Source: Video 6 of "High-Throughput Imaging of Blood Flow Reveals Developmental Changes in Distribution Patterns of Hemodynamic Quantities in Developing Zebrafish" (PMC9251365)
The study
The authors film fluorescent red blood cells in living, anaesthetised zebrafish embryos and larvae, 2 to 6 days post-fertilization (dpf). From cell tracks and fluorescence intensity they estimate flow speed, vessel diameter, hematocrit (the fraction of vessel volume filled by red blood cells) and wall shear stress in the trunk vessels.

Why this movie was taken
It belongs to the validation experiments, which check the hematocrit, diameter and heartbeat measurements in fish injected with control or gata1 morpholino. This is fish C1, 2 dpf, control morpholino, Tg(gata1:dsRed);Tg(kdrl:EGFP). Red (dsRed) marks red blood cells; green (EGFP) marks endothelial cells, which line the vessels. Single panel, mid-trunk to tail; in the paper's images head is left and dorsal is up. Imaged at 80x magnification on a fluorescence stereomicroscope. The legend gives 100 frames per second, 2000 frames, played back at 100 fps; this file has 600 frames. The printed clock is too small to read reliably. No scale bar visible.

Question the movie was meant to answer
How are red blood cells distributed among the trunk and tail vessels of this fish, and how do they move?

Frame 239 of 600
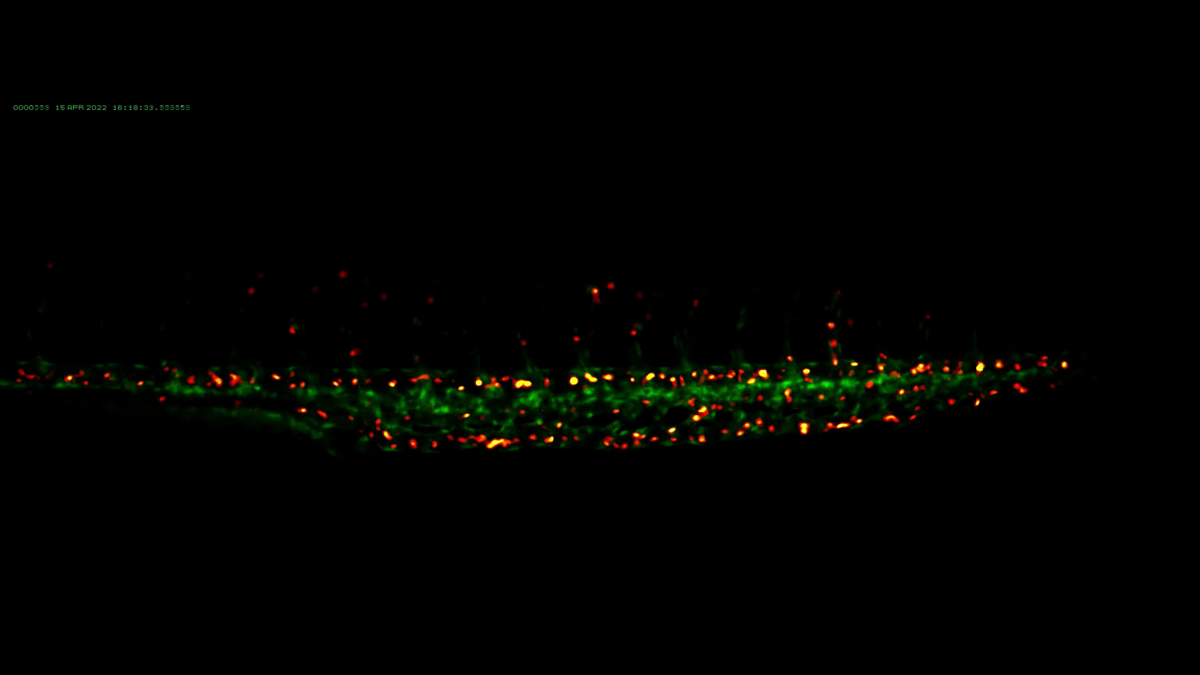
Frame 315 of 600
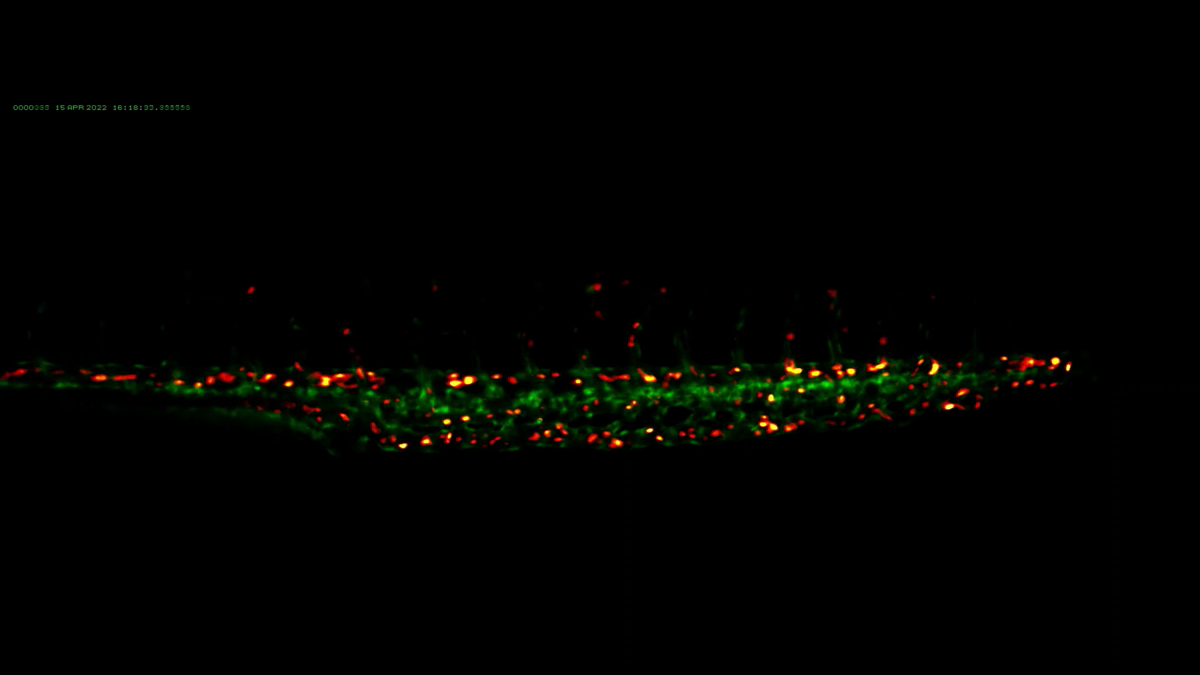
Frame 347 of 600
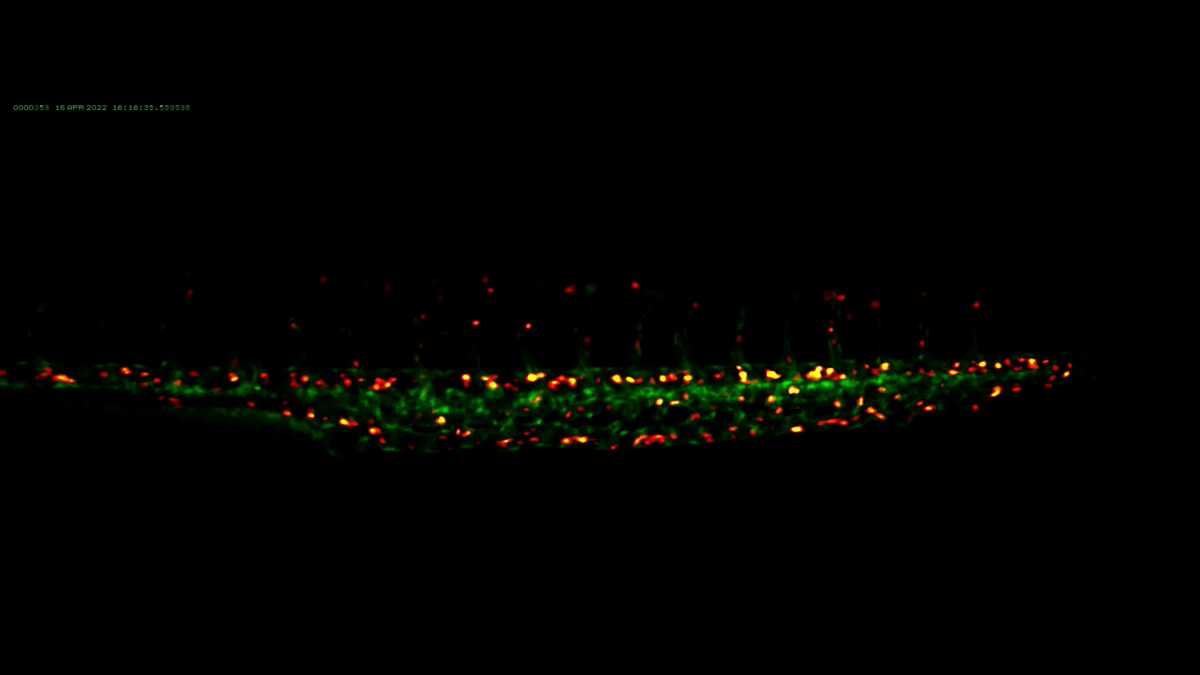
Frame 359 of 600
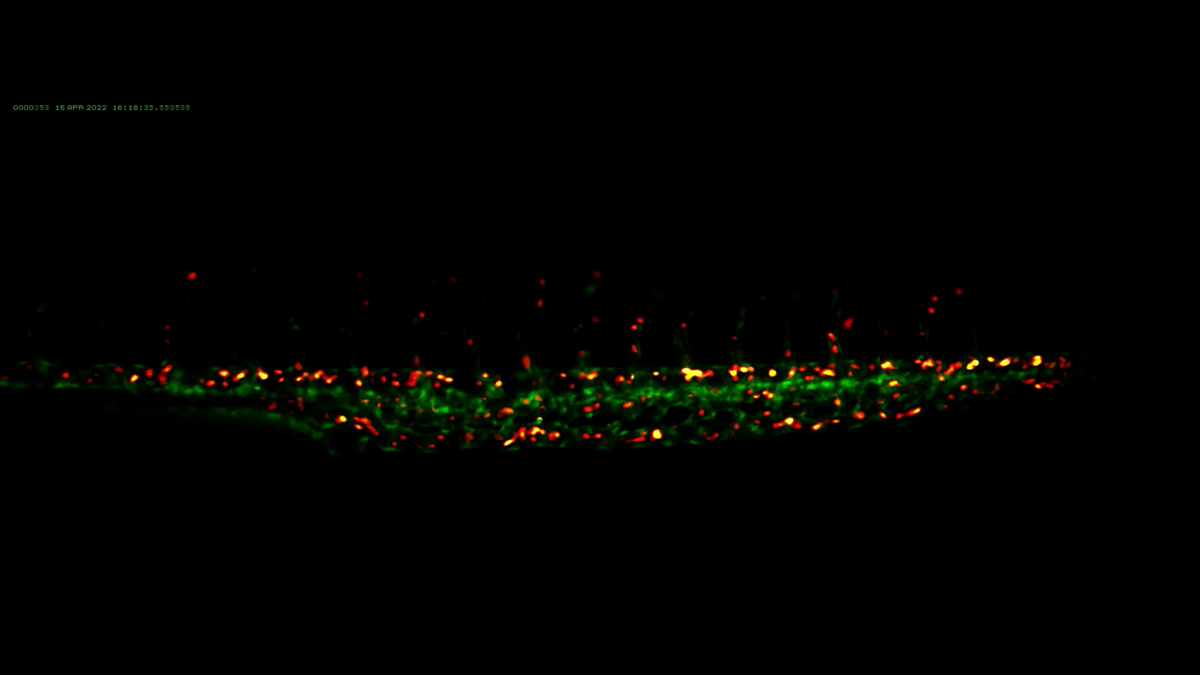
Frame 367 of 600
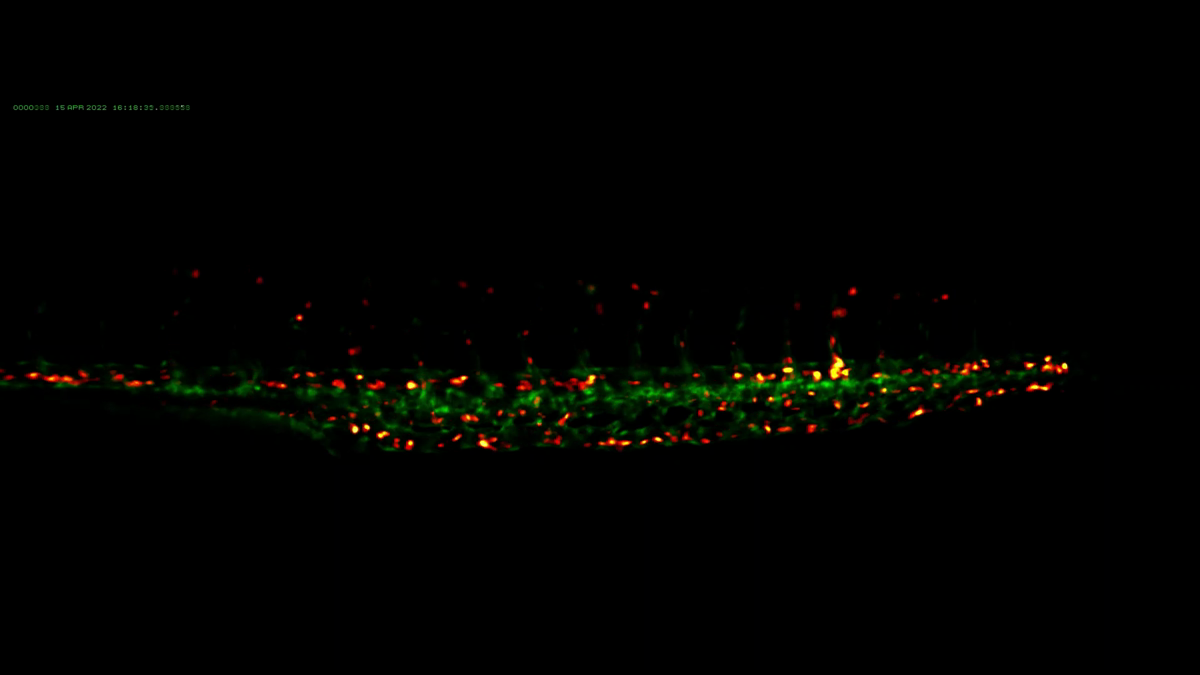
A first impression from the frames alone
Two lodged cells reversibly shut a whole side loop for about six beats. Seen: one cell holds at mid-height and another at the ventral end of the drain in frames 274, 291, 308, 315 and 325; both are gone by 342. The feeder is almost empty from about 254, then a cell enters near 315, waits, and climbs as the plug clears near 326. Established: red cells in fine vessels add resistance and oppose entry of more cells. Inference: the plug raised loop resistance and one surge cleared it. Weak point: the feeder went quiet slightly before the plug was visible, so chance entry or an earlier unseen narrowing is possible.

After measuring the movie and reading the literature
Red-cell train stalls in one fish vein
In one two-day-old zebrafish, three red blood cells travelling in line down one small trunk vein stopped together for about two seconds, rocked in place while neighbouring vessels kept flowing, and then left together; this single event does not show that the artery feeding that vein was shut off.

Two tests that the claim needs could not be run: a plasma tracer and an induced blockage. A third, whether other held cells also stop their vessels, came out against a general rule: visible traffic stopped in 1 of 4 clear drain-side holding episodes in this fish.

The stall itself is real: one event, one loop, one fish. A loop runs up an artery-side vessel at x~295, along the dorsal vessel, and down a vein-side vessel at x~350. A group of cells runs down the drain in frames 256-265; by 266 three of them stand still, and all leave in 325-327. The first reader saw two; a dimmer third lies between them. At a heartbeat of 10.3 frames the hold lasts nearly six beats, about two seconds if the file spans the stated 20-second recording.

The cells are not fixed. They rock by about a pixel and creep towards the outlet, while sharp tissue landmarks move about 0.05 to 0.2 pixel. Shared arrest and release suggest one obstruction at the outlet with the others held up behind it. Against a rigid column, the three creep at different rates and the lowest rocks out of phase. Which cell is the plug, and whether the wall narrowed, is untested.

The pause is local: aortic speed and most neighbouring traffic hardly change.

The claim that the plug shut the whole loop is weak. The feeder's last cell entered about 20 frames before the arrest. At its mean rate so long an empty stretch has a chance near 0.10, and a longest gap of 81 frames appears in 42% of random records. For a link, the one cell that enters during the plug waits at the feeder mouth, hesitates at mid-height in 318-323, and moves on as the plug clears. Against closure, that cell jumps some 35 pixels in one systole while the held cell A moves two or three, so fluid leaked, left elsewhere or was stored. Equally low diastolic advance occurs in two unplugged beats.

No second drain-and-feeder pause was found in three other movies, though loops were not checked one by one; Video 7 has one clear held cell.

The source paper does not mention the event in the parts examined, including Figure S4, which shows this fish. Occlusive feedback in this network is published and transient capillary stalls are known in mouse brain. What remains is one clear, modest example of a known kind; its cause and its effect on the feeder are inferred.

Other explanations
1. Chance lack of red-cell entry explains the quiet feeder. FOR: last entry precedes the arrest; p 0.10; 42% for the gap. AGAINST: one cell (1 of 1 entering during the plug) waited at the mouth, hesitated at mid-height and moved on as the plug cleared. About 45% as full explanation of the empty feeder; does not explain the held cells.
2. Transient narrowing or outside compression of the outlet. FOR: would look the same; the green outlet is overlaid by bright cells. AGAINST: no wall movement visible. 15-20%, not excluded.
3. A, B and C each stuck separately. FOR: unequal creep and C's different phase. AGAINST: same-frame arrest, near-simultaneous release, rocking. 10%.
4. Pressure balance with stagnation and no obstruction. AGAINST: abrupt stop, steady neighbours. 5%.
5. Codec or repeated-frame artefact: excluded.

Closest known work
Nearest opened: PMC5747476. In the zebrafish trunk, cells nearly block intersegmental arteries, slow flow and lower entry of further cells within 0.3 s. Same: vessel network, occlusive feedback. Differs: transit feedback in arteries, not a multi-beat halt in a venous vessel; passages read do not describe stalls. Left as new: one seconds-long, self-clearing hold of three cells in a venous vessel. 
PMC12340613 (opened): spontaneous transient capillary stalls in mouse cortex, flux to zero and recovery. Same kind of event, other organ. 
PMC3419171 (opened, keyword passages): bidirectional cell movement in zebrafish brain segments due for pruning; no plug. 
PMC6501506: could not be opened, so capillary stalling by red cells there is untested.

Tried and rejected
- Stationary-spot scan of Videos 6, 7, 8, 1: finds the known event (266-325) but also fixed spots; only kymographed cases are counted.
- Other held cells as controls: at x417 (129-246, 264-300) and x885 (108-248) cells keep coming down. This counts against a general rule that a held cell stops its vessel, unless those cells run in an overlapping opposite-side vessel, which the projection cannot settle.
- Feeder diastolic advance: +5 px during the plug is low, but two unplugged diastoles gave +5 and +6.
- Cardiac locking: sinusoid fit left large residuals and phase-binned means are irregular. I claim rocking, not beat-locking.
- Empty drain and dorsal segment: not independent evidence, as they can only carry cells that entered the feeder.
- Not run: plasma tracer, induced blockage, loop-by-loop kymographs in other fish.

